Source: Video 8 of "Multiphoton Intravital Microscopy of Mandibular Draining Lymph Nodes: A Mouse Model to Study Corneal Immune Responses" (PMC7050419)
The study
The authors set up a way to film immune cells inside the mandibular lymph nodes, which drain the cornea, in living anaesthetised mice. The node is exposed by surgery, lifted slightly on a spatula with its vessels intact, and kept at about 37 °C.

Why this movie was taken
Most of the study films CD11c-YFP cells; this movie tests whether the same set-up can be used for another immune cell type. It shows the parafollicular area (T cell zone) of a node from an untreated (steady-state) T-Red transgenic mouse, in which T cells selectively express DsRed (red). Blue is second harmonic generation from collagen. Single panel, after an opening title card. The methods give 70 µm deep volumes, 3 µm z-steps, one volume every 30 s for 30 min; the clock in the last frame reads 24:46.565, presumably min:s. Whether every recorded time point is shown is not stated. Scale bar 50 µm.

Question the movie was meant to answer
How are T cells arranged in the resting mandibular node, and what, if any, movement do they show over time?

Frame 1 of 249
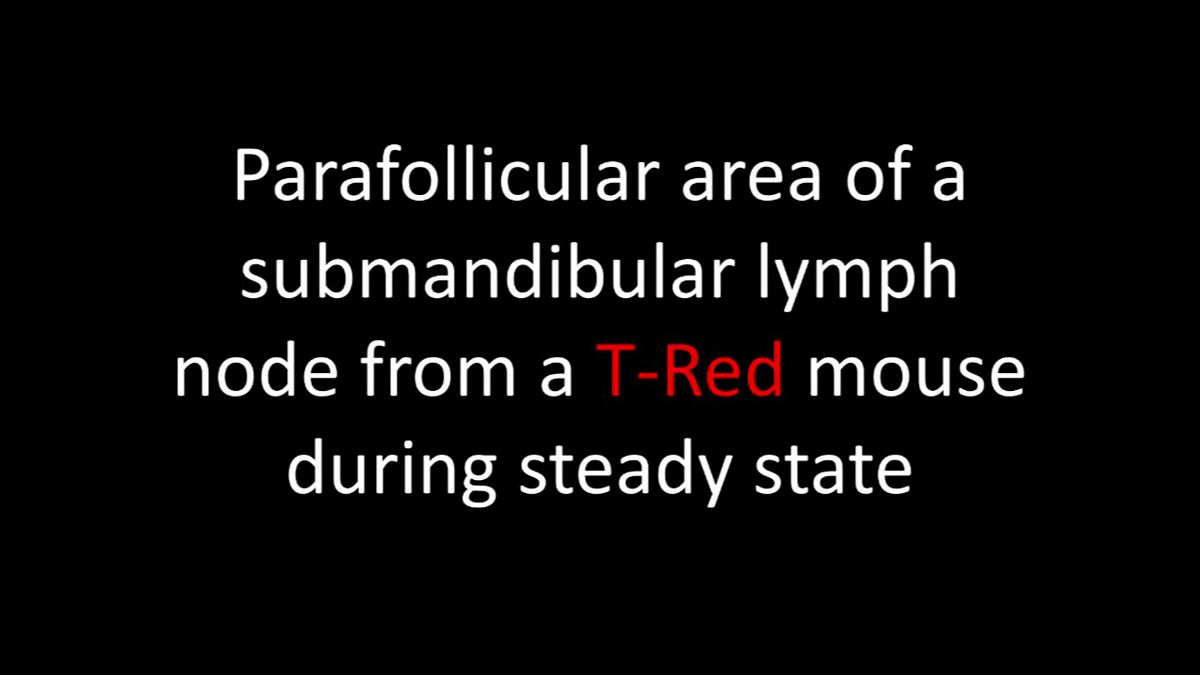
The system is the T cell zone of a mandibular lymph node, the station where antigen and dendritic cells draining from the cornea can meet T cells. From work in other lymph nodes, naive T cells enter from blood through high endothelial venules, drawn and retained by CCR7 responding to CCL19 and CCL21. They then crawl along a scaffold of fibroblastic reticular cells at roughly 10 µm per minute, with frequent stops and turns. This wandering lets rare antigen-specific cells scan many dendritic cells before leaving through the lymphatics within about a day.

In this mouse the T cells carry DsRed, so the reporter shows their position and shape but not their specificity or activation. Collagen gives second harmonic signal, marking the capsule and fibres. Dendritic cells, reticular cells and vessels are unlabelled, so their guidance can only be inferred. The live node keeps its blood supply and is held near 37 °C, which matters because T cell motility falls with cooling or poor oxygenation.

The frame is only a title card, stating steady state: no deliberate corneal challenge has been given. No cell is visible yet, so packing and movement remain open. If physiology is intact, I would expect independent wandering rather than swarming or prolonged arrest.

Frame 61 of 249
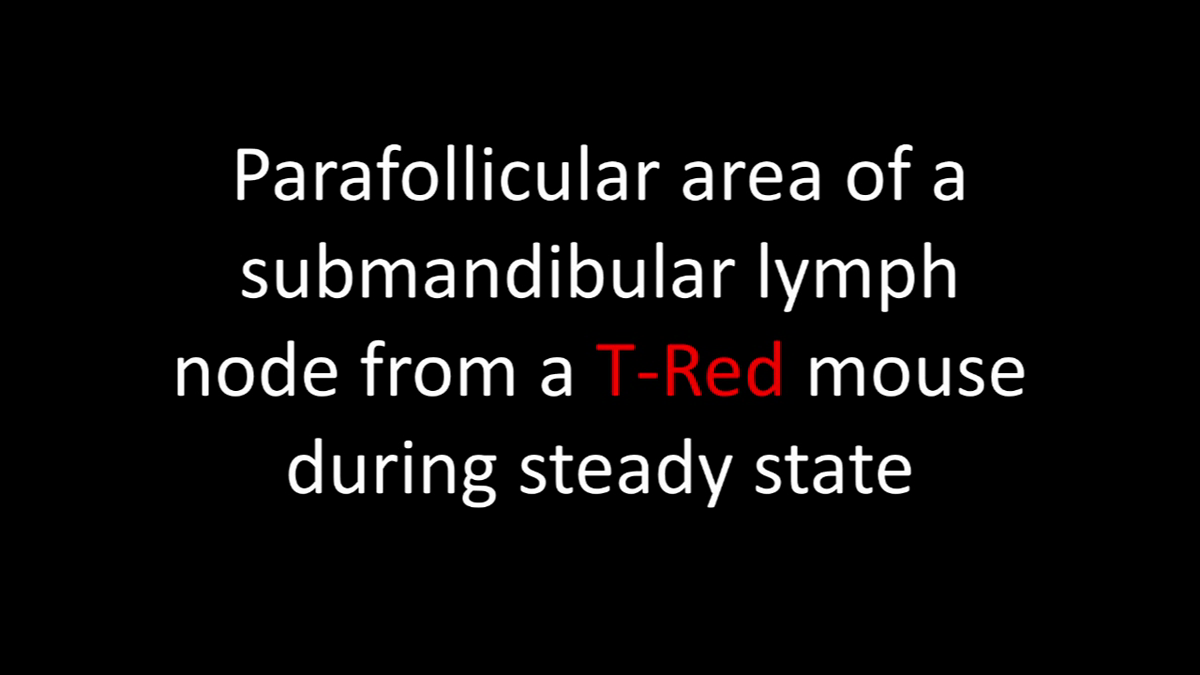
The T cells and collagen of the node have not yet come into view: the title card is still showing, so this interval carries no evidence about how the T cells are packed or whether they move. None of it counts as biological time, and the unchanged picture should not be read as T cell arrest.

The expectation of independent wandering therefore stands untested. Once tissue appears, the useful test will be whether neighbouring T cells change shape and move in different directions while the collagen stays put. That would point to active crawling, whereas cells and collagen shifting together would point to breathing, pulse or drift of the lifted node.

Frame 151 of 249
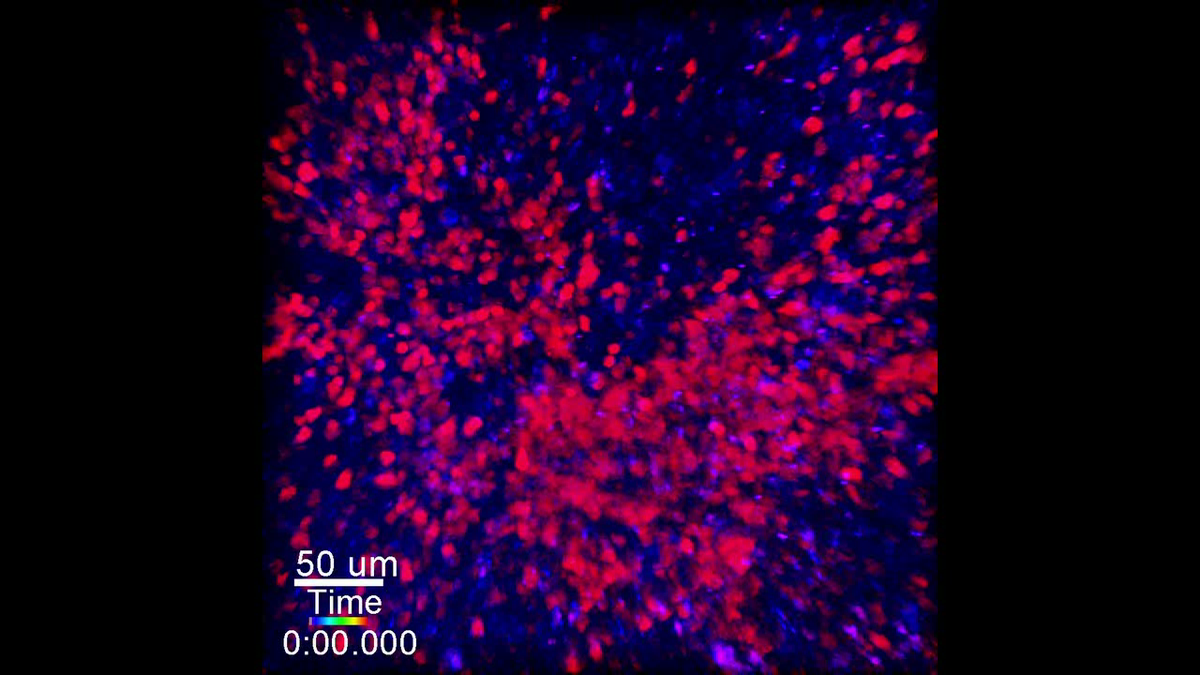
The resting node holds its T cells as a crowded but uneven population. They merge into a dense, broad band across the middle and lower tissue, and thin to separate cells around it. Most separable cells are compact, roughly 8–12 µm across, as expected for small lymphocytes. Some of the merging comes from viewing a deep volume at once, so the band need not mean T cells are stuck together.

A T cell-poor area more than 100 µm wide borders the band, and smaller gaps lie among the cells on the other side. The large one could be the edge of a B cell follicle, whose cells are unlabelled; the small ones could be vessels or stroma. Collagen signal is faint and speckled with no thick capsule sheet, fitting a view inside the node.

Some cells are elongated, suggesting crawling, but those fanning outward near the margins may be stretched by the 3D rendering. The clock reads zero, so movement remains untested.

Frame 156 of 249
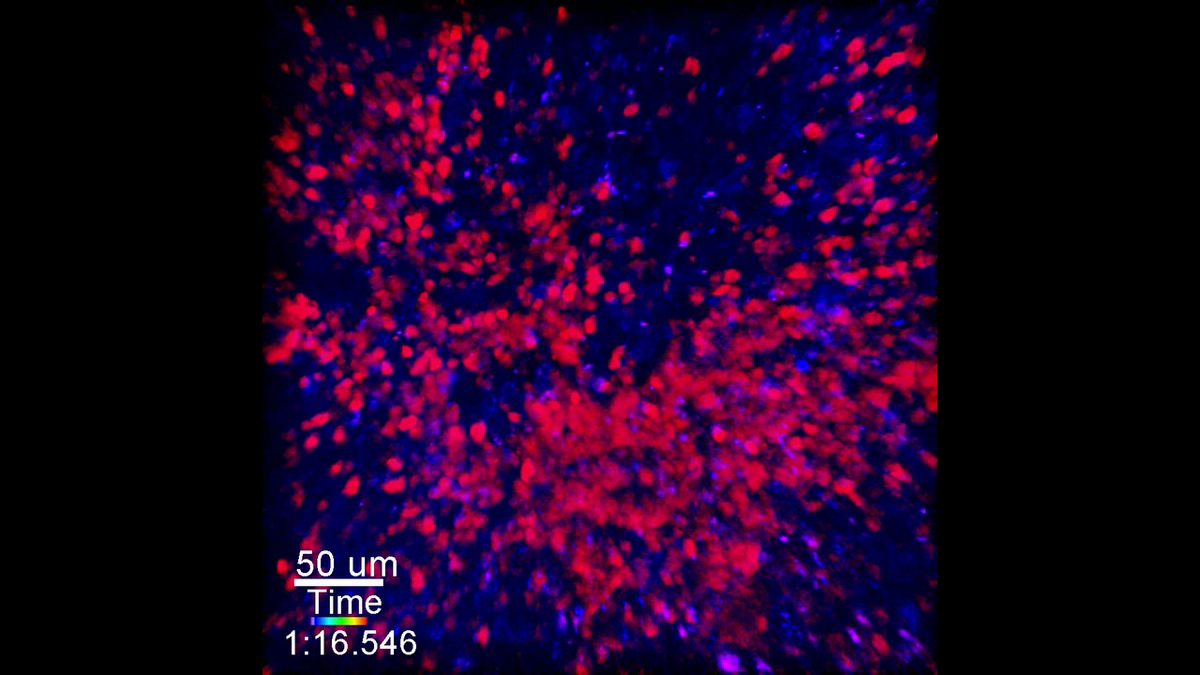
The T cells keep the same overall arrangement over these 76 seconds, while the node itself shifts slightly. Many recognisable T cells move about 3–6 µm the same way, most clearly on the sparser side away from the large T cell-poor area, and some collagen specks go with them. This shared displacement is tissue drift, probably from breathing or settling of the lifted node, not crawling.

Some local changes go beyond the drift. Two rounded T cells in the small gap above the dense band become one elongated profile, and several neighbours regroup. Independent crawling and shape change would explain this, but so would overlap at different depths or slight vertical motion.

At about 10 µm per minute, a T cell moving straight would cover roughly 13 µm, more than its own width. Many traceable cells covered less, fitting pauses or turns, though three volumes, spaced about 38 s apart by the clock, cannot distinguish these from slow motility. The dense band and T cell-poor area persist, so they reflect tissue organisation rather than a momentary cluster.

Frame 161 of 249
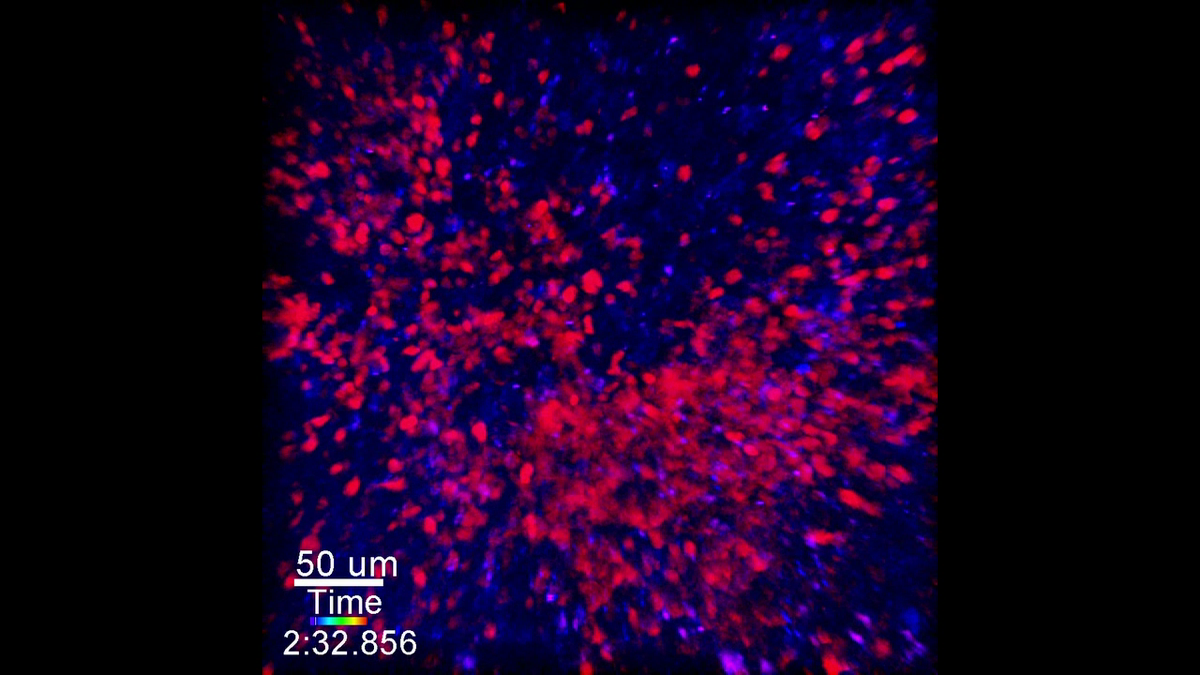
Some T cells are now changing shape and place on their own, the best support so far for active crawling in the resting node. Several central collagen specks barely move over these 76 seconds, so shared drift explains less here than before. Below the outer end of the dense band, one T cell lengthens by 1:55 and is shorter and thicker by 2:33, as expected when a crawling lymphocyte extends its front and pulls up its rear. A second elongated cell comes into view nearby by 2:33, probably from another depth or from among its neighbours.

The elongated profile in the small gap separates into two rounded bodies, then becomes a bent shape, so the earlier merging was reversible: brief contact, overlap in depth or one cell constricting. T cells also fill part of a notch in the band's upper edge.

Many compact cells barely move, so motility is uneven. The T cell-poor area persists, suggesting local exchange within a stable compartment.

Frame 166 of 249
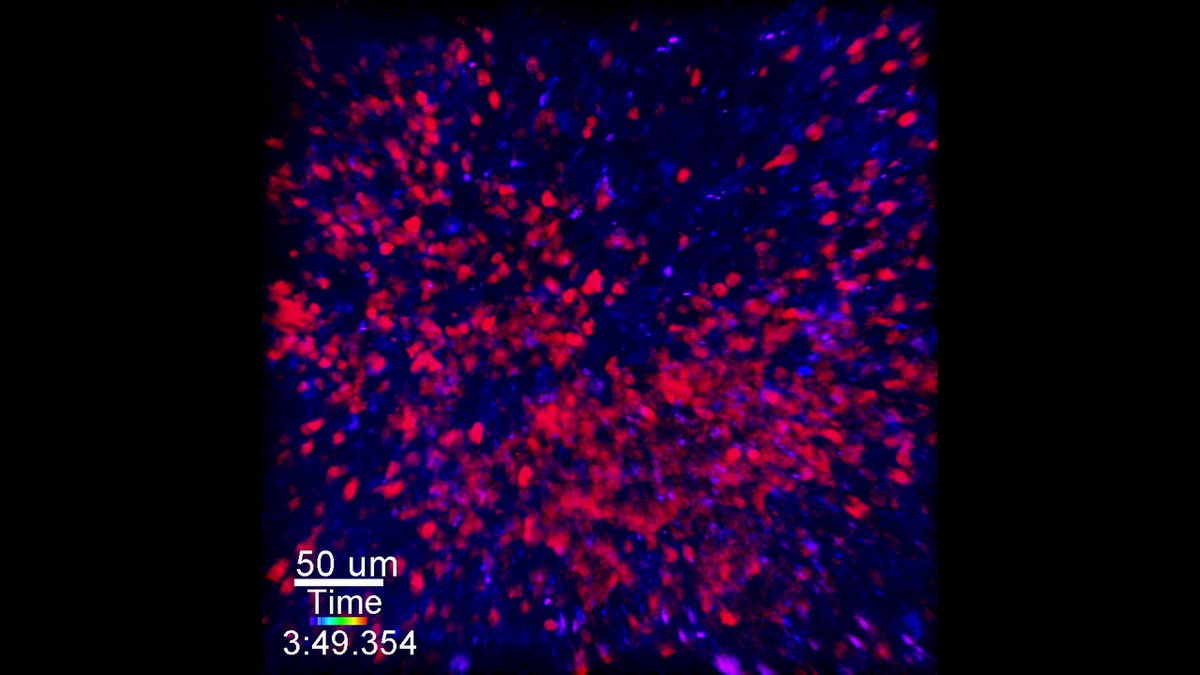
The T cells keep reshaping and exchanging places locally, with no common direction and no convergence into a swarm. At the border of the T cell-poor area, one T cell changes from compact at 2:33 to a broad body with a narrow tail at 3:49. That is the polarised form expected of a crawling lymphocyte, with a leading front and a trailing uropod, though its body moves only about 5 µm. A neighbour further into the T cell-poor area hardly moves, so local drift cannot explain this change.

Beyond the dense band, the T cell that had shortened stays compact and nearly in place. The second elongated cell is lost from view by 3:11, so it was probably passing through depth or regrouping.

The DsRed signal is fading across the whole field: labelled cells now cover about a third less area than at the start. T cells that stay in place dim by roughly 2–4% per volume while collagen keeps its brightness, so bleaching probably explains much of the thinning inside the band, where a collagen strand shows more clearly. This is not evidence of T cells leaving, and the overall compartment persists.

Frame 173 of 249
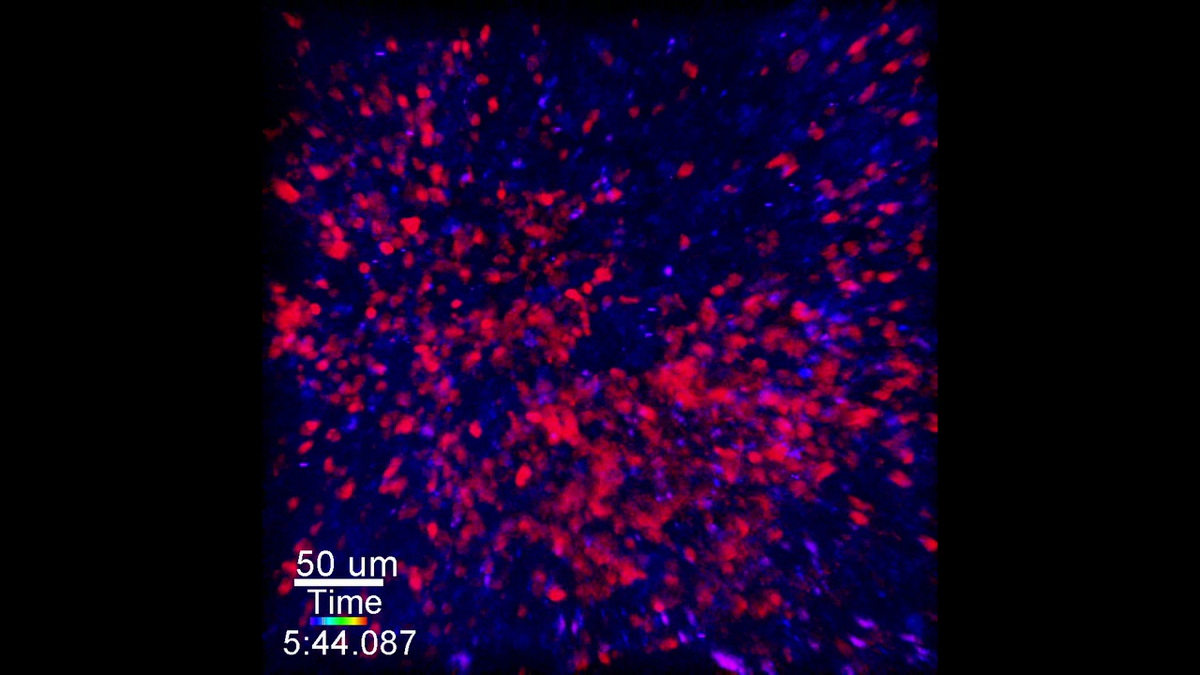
The T cells keep crawling and reshaping locally while their compartment holds, and some now outline the small gap above the dense band more sharply. From 4:27 an elongated profile lies along one side of the gap; by 5:44 it is a thin, bent profile, with a second slender one across the gap's upper edge. These could be single T cells stretched along a surface or several end to end. The gap is about 40–45 µm across, so a vessel such as a high endothelial venule, or a stromal structure, is plausible, but no marker identifies it and no T cell can be seen crossing its wall.

At the border of the T cell-poor area, the tailed T cell becomes shorter and bent with little net travel, while its neighbour stays put. That suggests it pulled in its tail and reoriented, though rotation in depth or overlap with a second cell is possible.

The DsRed signal keeps fading, most visibly on the sparser side, and labelled area falls by about a sixth. Collagen holds its position and overall brightness although single specks flicker, so bleaching fits better than a depth shift or T cells leaving.

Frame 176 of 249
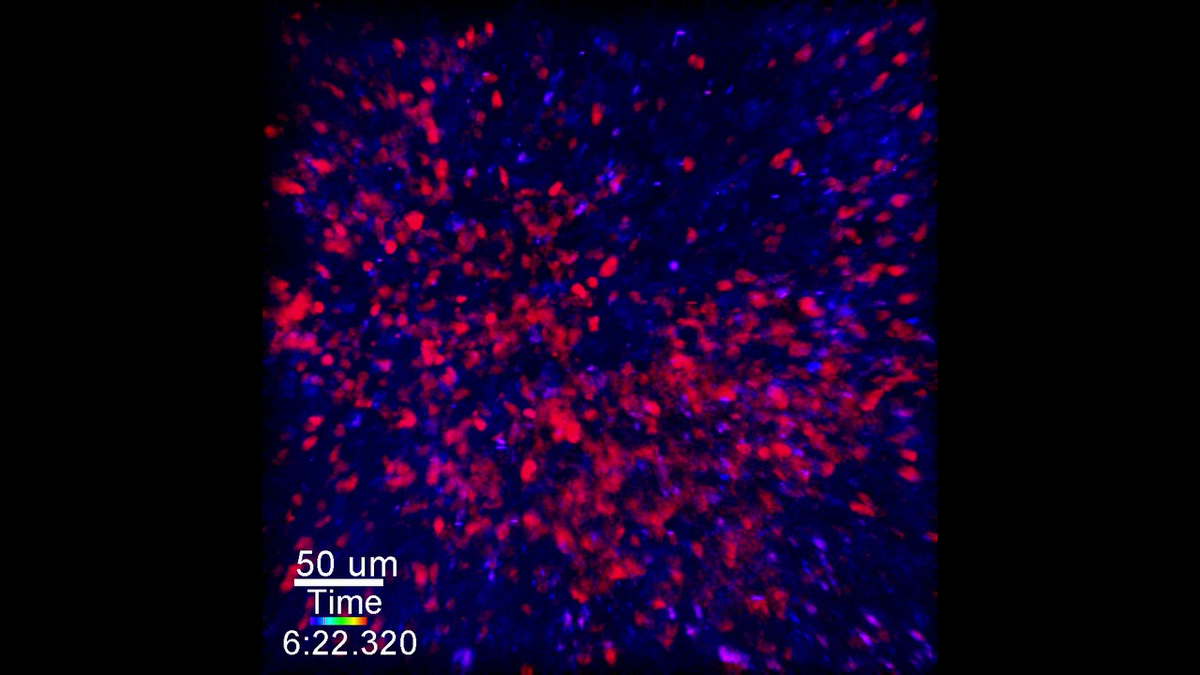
The node as a whole shifts over this 38 s step, while some T cells also rearrange beyond that shared motion. Collagen and separable T cells move together by about 4–6 µm, most around the T cell-poor area, so breathing or settling explains much of the displacement. The DsRed signal drops more in this step than in those just before it and the brightest part of the band breaks up, suggesting that depth changed too; this is not evidence of T cells dispersing.

Around the gap, the thin, bent profile becomes a rounded body and a separate short one, and a curved T cell profile appears on the opposite side. This favours several T cells end to end over one stretched cell, though motion during scanning could break up a profile. The sharper outline I noted earlier was therefore transient and says little about a vessel wall.

At the border, the bent profile of the formerly tailed T cell separates into a larger body and a small one, both almost in place after allowing for drift. The bend may therefore have been two overlapping cells, and the larger one appears to pause. The T cell-poor area persists.

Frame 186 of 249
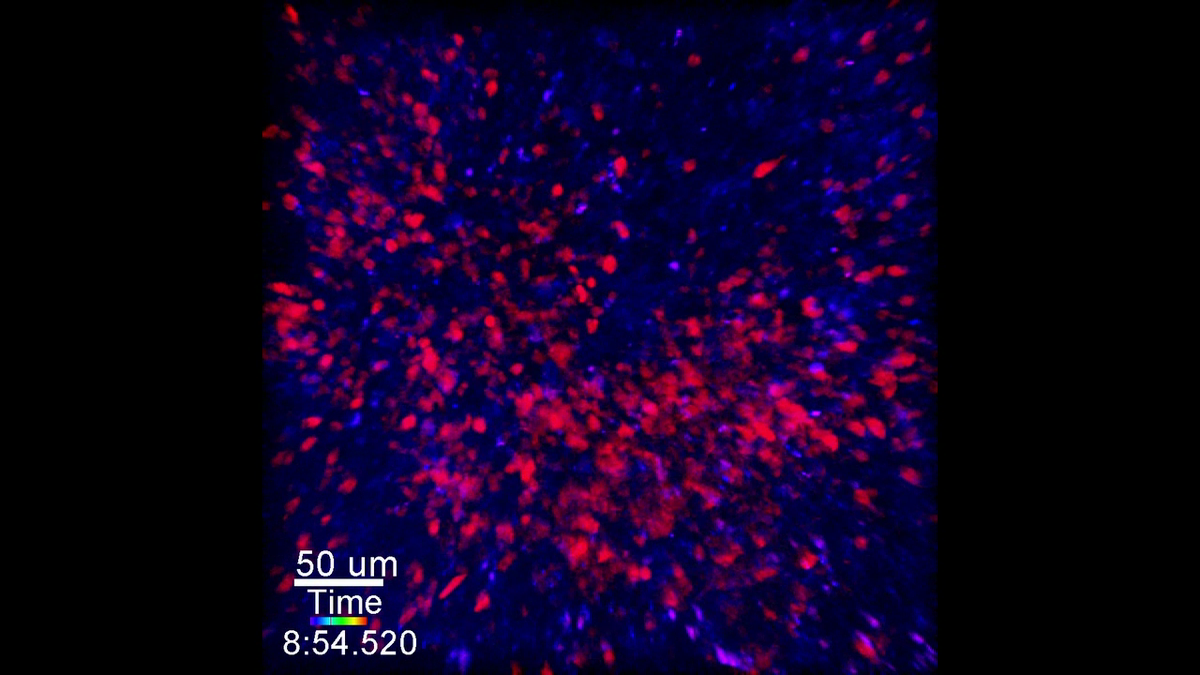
T cells are actively crawling through a resting node that ends this interval close to where it began. At the border of the T cell-poor area, what is probably the tailed cell I called paused resumes movement, but in the opposite direction: it now heads toward the side where its tail lay at 3:49. It stretches from about 7:38 and by 8:54 has a broad body and a pointed tail behind it, having advanced roughly 10 µm. A collagen speck in the same area and the compact neighbouring T cell hardly shift, so drift cannot explain it. At about 4 µm per minute, it fits stop-and-go migration, with the pause used to rebuild the front at the other end of the cell.

Other T cells stay put: the small bright cells beside the gap briefly look linked at 8:16, then separate almost in their original places.

In the dense band, one bright group loosens while another forms toward its outer end. Several collagen features hold position, favouring local exchange of cells, though depth overlap may contribute. Nothing shows lasting clustering or collective migration.

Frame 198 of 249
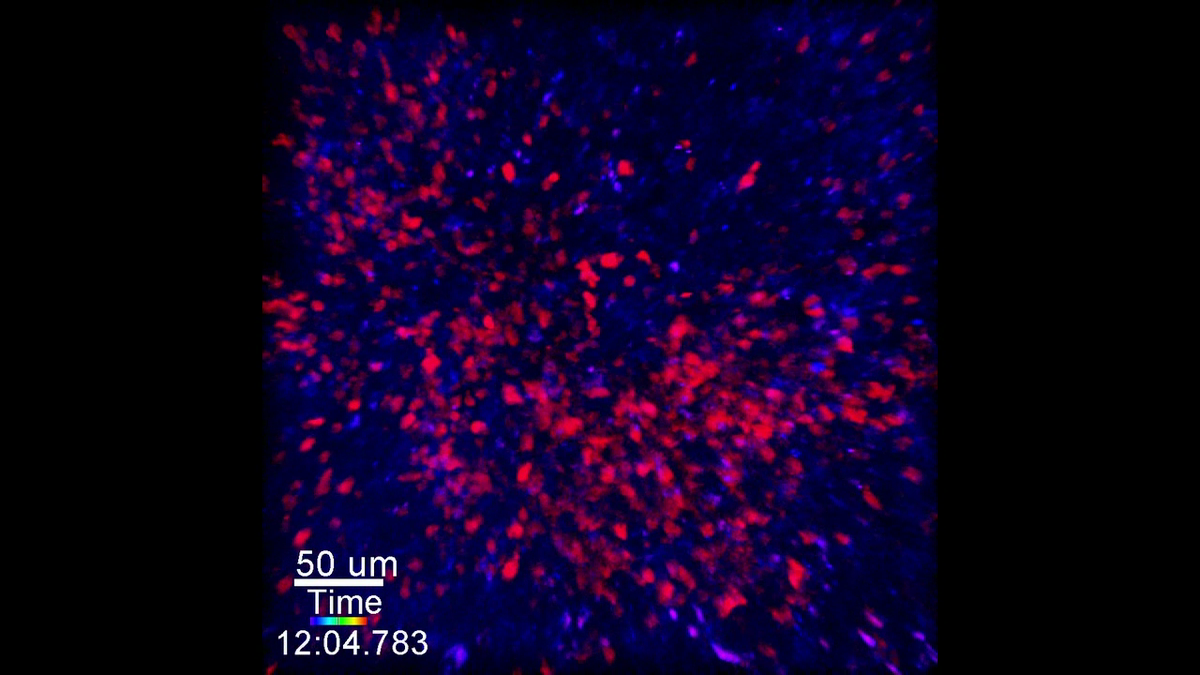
T cells keep crawling at uneven speeds, and the node is steady enough here to show it: several collagen features hold position while cells around them reshape. At the border of the T cell-poor area, the tailed cell pulls in its tail, creeps along in compact form from 9:32 and covers about 10 µm by 11:26, still away from the side where its tail lay and at about 4 µm per minute. In the last step it makes almost no progress. Instead it stretches to about 20 µm, with its broad body at the far end and a narrower extension reaching back along the path it came by. That could be a trailing tail, or a new front forming at the rear.

Beside the small gap, the bright T cells draw into a compact, elongated group from 10:10, then form a broken line along the gap's side by 12:04. I had discounted the earlier outline as transient; its return makes a shared surface, such as a vessel or reticular fibre, somewhat more plausible, though none is labelled.

In the dense band, the bright group near the outer end loosens while T cells become more prominent along the edge facing the gap. This fits local exchange, perhaps with depth overlap, rather than a lasting cluster.

